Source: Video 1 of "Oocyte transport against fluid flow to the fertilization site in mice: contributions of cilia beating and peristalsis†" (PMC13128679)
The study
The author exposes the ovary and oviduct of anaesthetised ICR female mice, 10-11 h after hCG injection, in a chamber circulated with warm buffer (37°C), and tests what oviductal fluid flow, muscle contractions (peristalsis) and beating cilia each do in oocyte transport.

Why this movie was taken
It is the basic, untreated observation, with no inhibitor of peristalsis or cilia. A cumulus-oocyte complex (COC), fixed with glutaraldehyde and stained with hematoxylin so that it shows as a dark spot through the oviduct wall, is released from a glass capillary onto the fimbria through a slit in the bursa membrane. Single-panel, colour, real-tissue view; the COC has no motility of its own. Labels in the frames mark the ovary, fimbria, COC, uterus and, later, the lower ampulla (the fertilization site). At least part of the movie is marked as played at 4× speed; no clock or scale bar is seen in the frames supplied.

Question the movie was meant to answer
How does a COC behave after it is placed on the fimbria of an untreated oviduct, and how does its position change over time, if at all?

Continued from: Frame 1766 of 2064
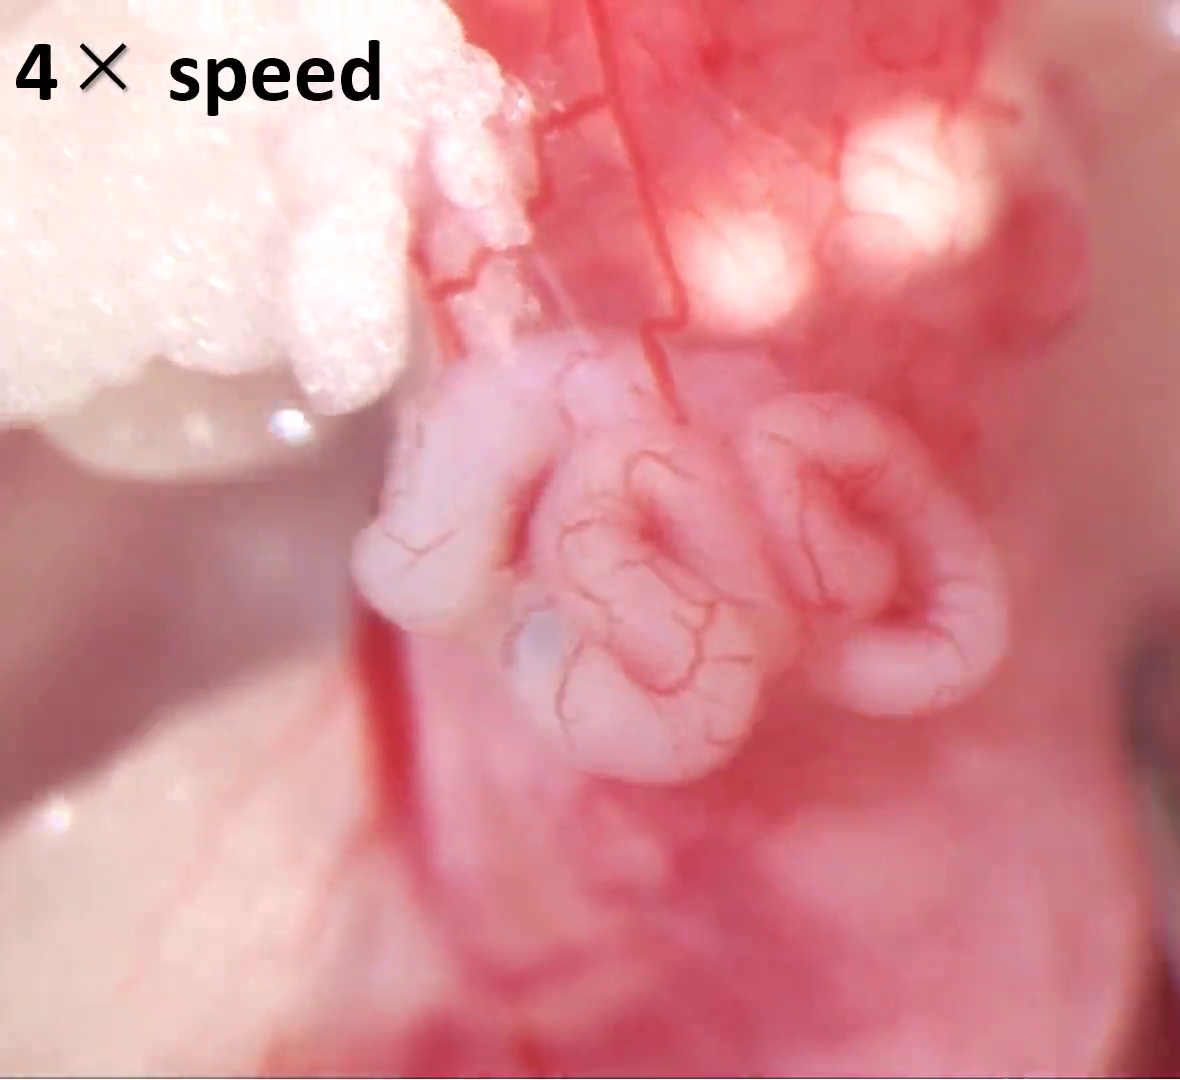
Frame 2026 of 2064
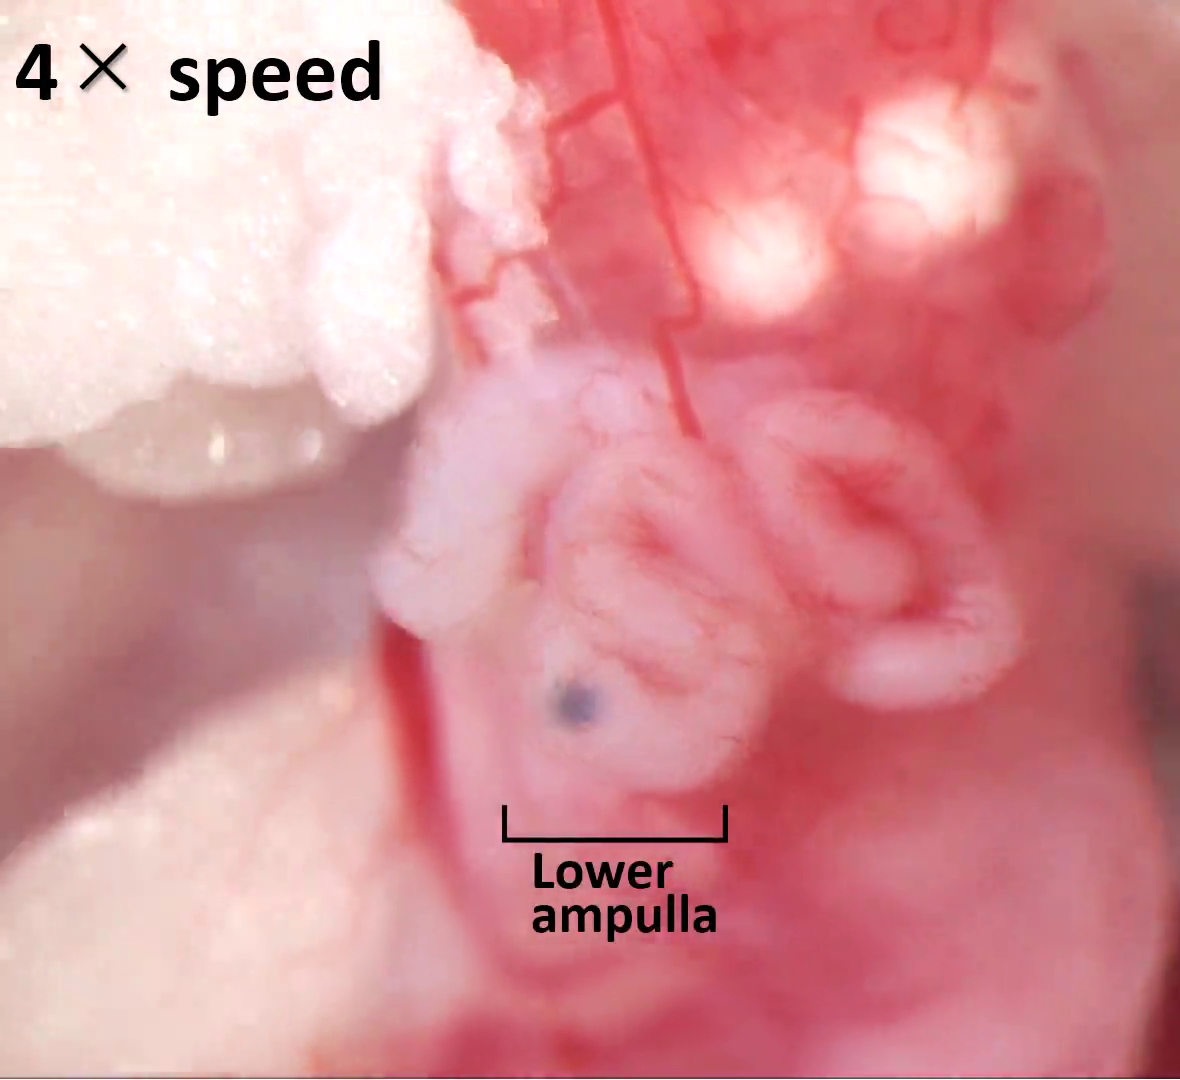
The oviduct delivers the COC to the lower ampulla, the fertilization site. The label now identifies the middle coil, which supports the earlier reading that the two coils are consecutive stretches of ampulla. From the near edge of this coil, the COC creeps beneath a wall vessel and farther from the outer loop's tip. Its advance is gradual and small, with little further gain at the end, when the whole tract shifts and the vessels blur. Whether it has stopped is unclear.

The pale shadow becomes a dark, compact spot, probably because the COC comes out of the deep connecting bend and lies closer to the thin ampullary wall. Its staining and cumulus need not have changed.

The coil keeps its calibre, with no constriction behind the COC and no clear backward step. Ciliary sweeping therefore remains the likelier driver, but this untreated movie cannot exclude weak contractions or inward flow; separating them needs the inhibitor experiments. It does show that a fixed COC, unable to move itself, can travel from fimbria to lower ampulla.

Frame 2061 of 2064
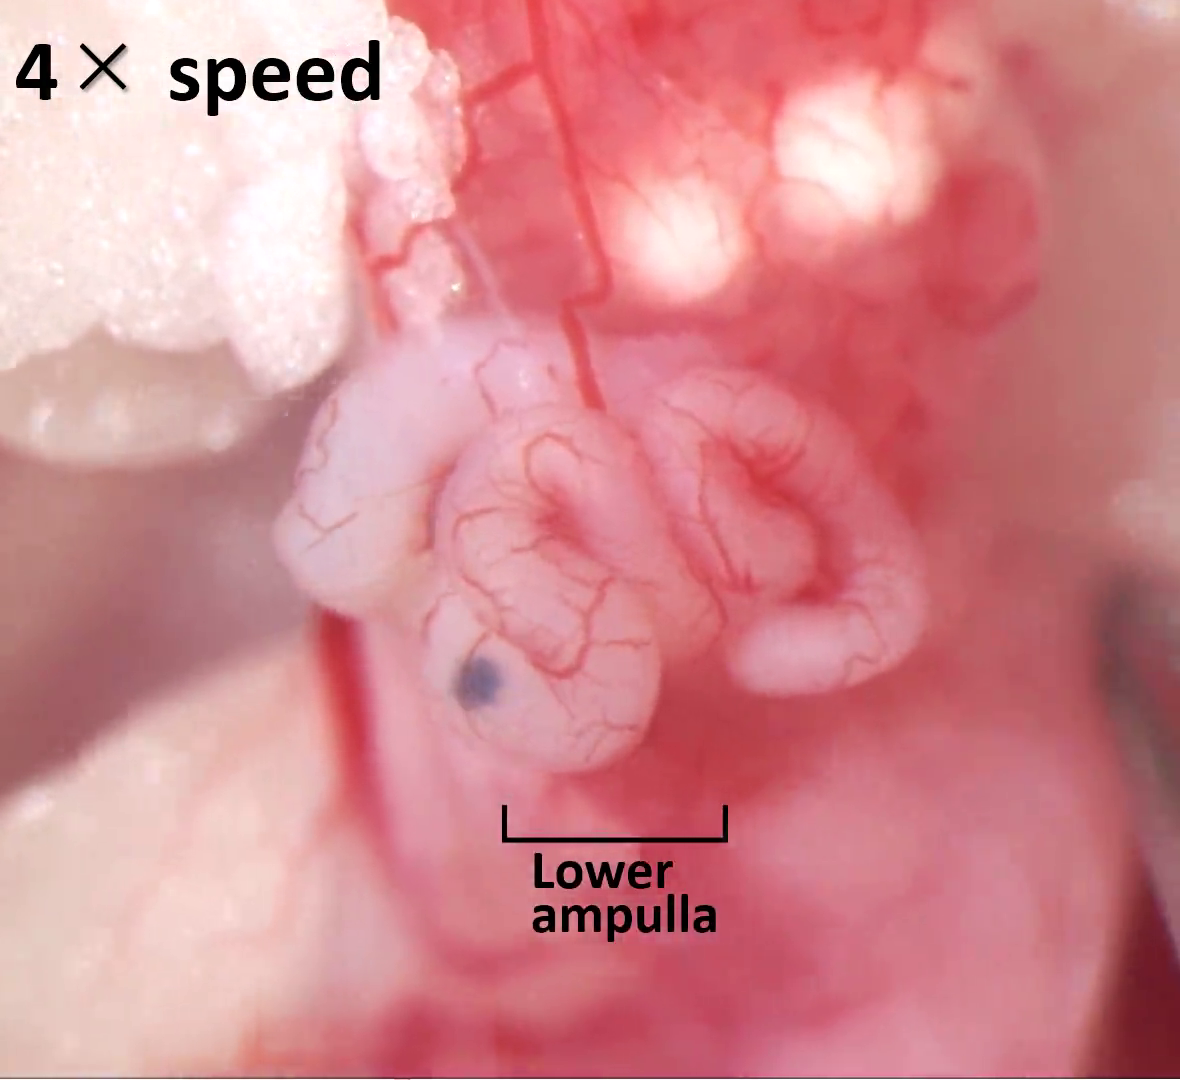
The oviduct now keeps the COC in the lower ampulla with no clear net advance. The complex stays near the same edge of its coil, beside the same fine wall vessels, while ovary, coils and COC drift together by nearly equal amounts. That shared drift is passive, probably from breathing or handling. The wall vessels and COC edge sharpen as focus returns, which is not a change in blood flow or staining.

The previous note left open whether the COC had stopped; a halt now looks more likely, but the interval is too short to exclude slow creep. In normal mouse pregnancy, COCs are retained in the ampulla for fertilization before moving into the isthmus. Weaker net ciliary drive, mucosal folds or resistance downstream could hold this one, but none can be seen acting. The coil keeps its calibre, with no travelling constriction. The untreated oviduct has therefore carried a passive COC from fimbria to fertilization site, by a force this movie alone cannot identify.

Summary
The oviduct takes up COCs at its ciliated fimbria and moves them through the ampulla, with cilia, muscle and fluid flow as possible forces. Times are frame numbers, because no clock is shown and only the part from about 1013 on is labelled 4×. By frame 261 the capillary had discharged the fixed COC onto the fimbrial rim and withdrawn, and the fimbria kept hold of it. From about 340 to 480 the COC's inner end grew pale while its outer end stayed dark, so uptake had probably begun. A loop then hid it (about 510–996). When forceps uncovered it near 997, the COC was wholly behind fimbrial tissue, so pickup was completed out of view. The oviduct carried it inward (1126–1256) into the far bend of the outer loop, probably upper ampulla, where it slowed from about 1413. It made little progress there, partly during handling, until about 1610, then stepped round the bend (1661), passed into the next coil (1766) and crept on in the labelled lower ampulla (2026), where it remained at 2061. No travelling constriction or clear backward step was seen. Ciliary sweeping of the cumulus matrix is probably the driver, but cilia and fluid flow were not visible.

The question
An untreated oviduct retains the COC at the fimbria, takes it in, then carries it through two ampullary coils to the lower ampulla. The movie answers this clearly for the overall route: the COC starts outside the fimbria (frame 1), lies inside it (1013), then within the outer loop (1256, 1536), and ends inside the labelled coil (2026–2061). Its progress relative to wall vessels and loop edges exceeds shared tissue drift. The answer is partial for timing and for the moment of entry, because the COC was hidden, a likely cut occurs near 1491, and forceps repeatedly moved the tract. The final halt is too brief to confirm retention. This movie does not identify the driving force. In the study's companion movies, a COC still moved through the ampulla without peristalsis, but stayed in the upper ampulla after orthovanadate was given to stop cilia. That favours cilia, with one animal seen in each movie.

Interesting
1. The ampulla carried the COC without resolvable wall constriction or reversal, although 4× playback should make slow contractions easier to notice. Muscle may be unnecessary here, as the movie without peristalsis suggests, or anaesthesia may have weakened it. Confidence is moderate for both the observation and the cause. Wall-diameter tracking with and without a muscle relaxant, in an undisturbed tract, would test this.

2. Transport was stop-and-go rather than steady. The COC lingered at the outer loop's far bend (about 1413–1610), moved about one of its own lengths in some 40 frames, and paused again before the next coil (about 1657–1705). Curvature, mucosal folds or locally weaker ciliary drive might cause the pauses, but forceps tension and the likely cut affect the first. Confidence is moderate for the pattern and low for the cause. Repeated hands-off tracking, followed by mapping folds and cilia at that bend, would test it.

3. The glutaraldehyde-fixed COC was held by the fimbria, taken in and transported, so living cumulus cells seem unnecessary for all three. Surface matrix chemistry may suffice, though passive sticking could explain the hold. Confidence is fairly high that live cells are dispensable, low for adhesion. Comparing live, fixed, hyaluronidase-stripped COCs and inert beads would test this.

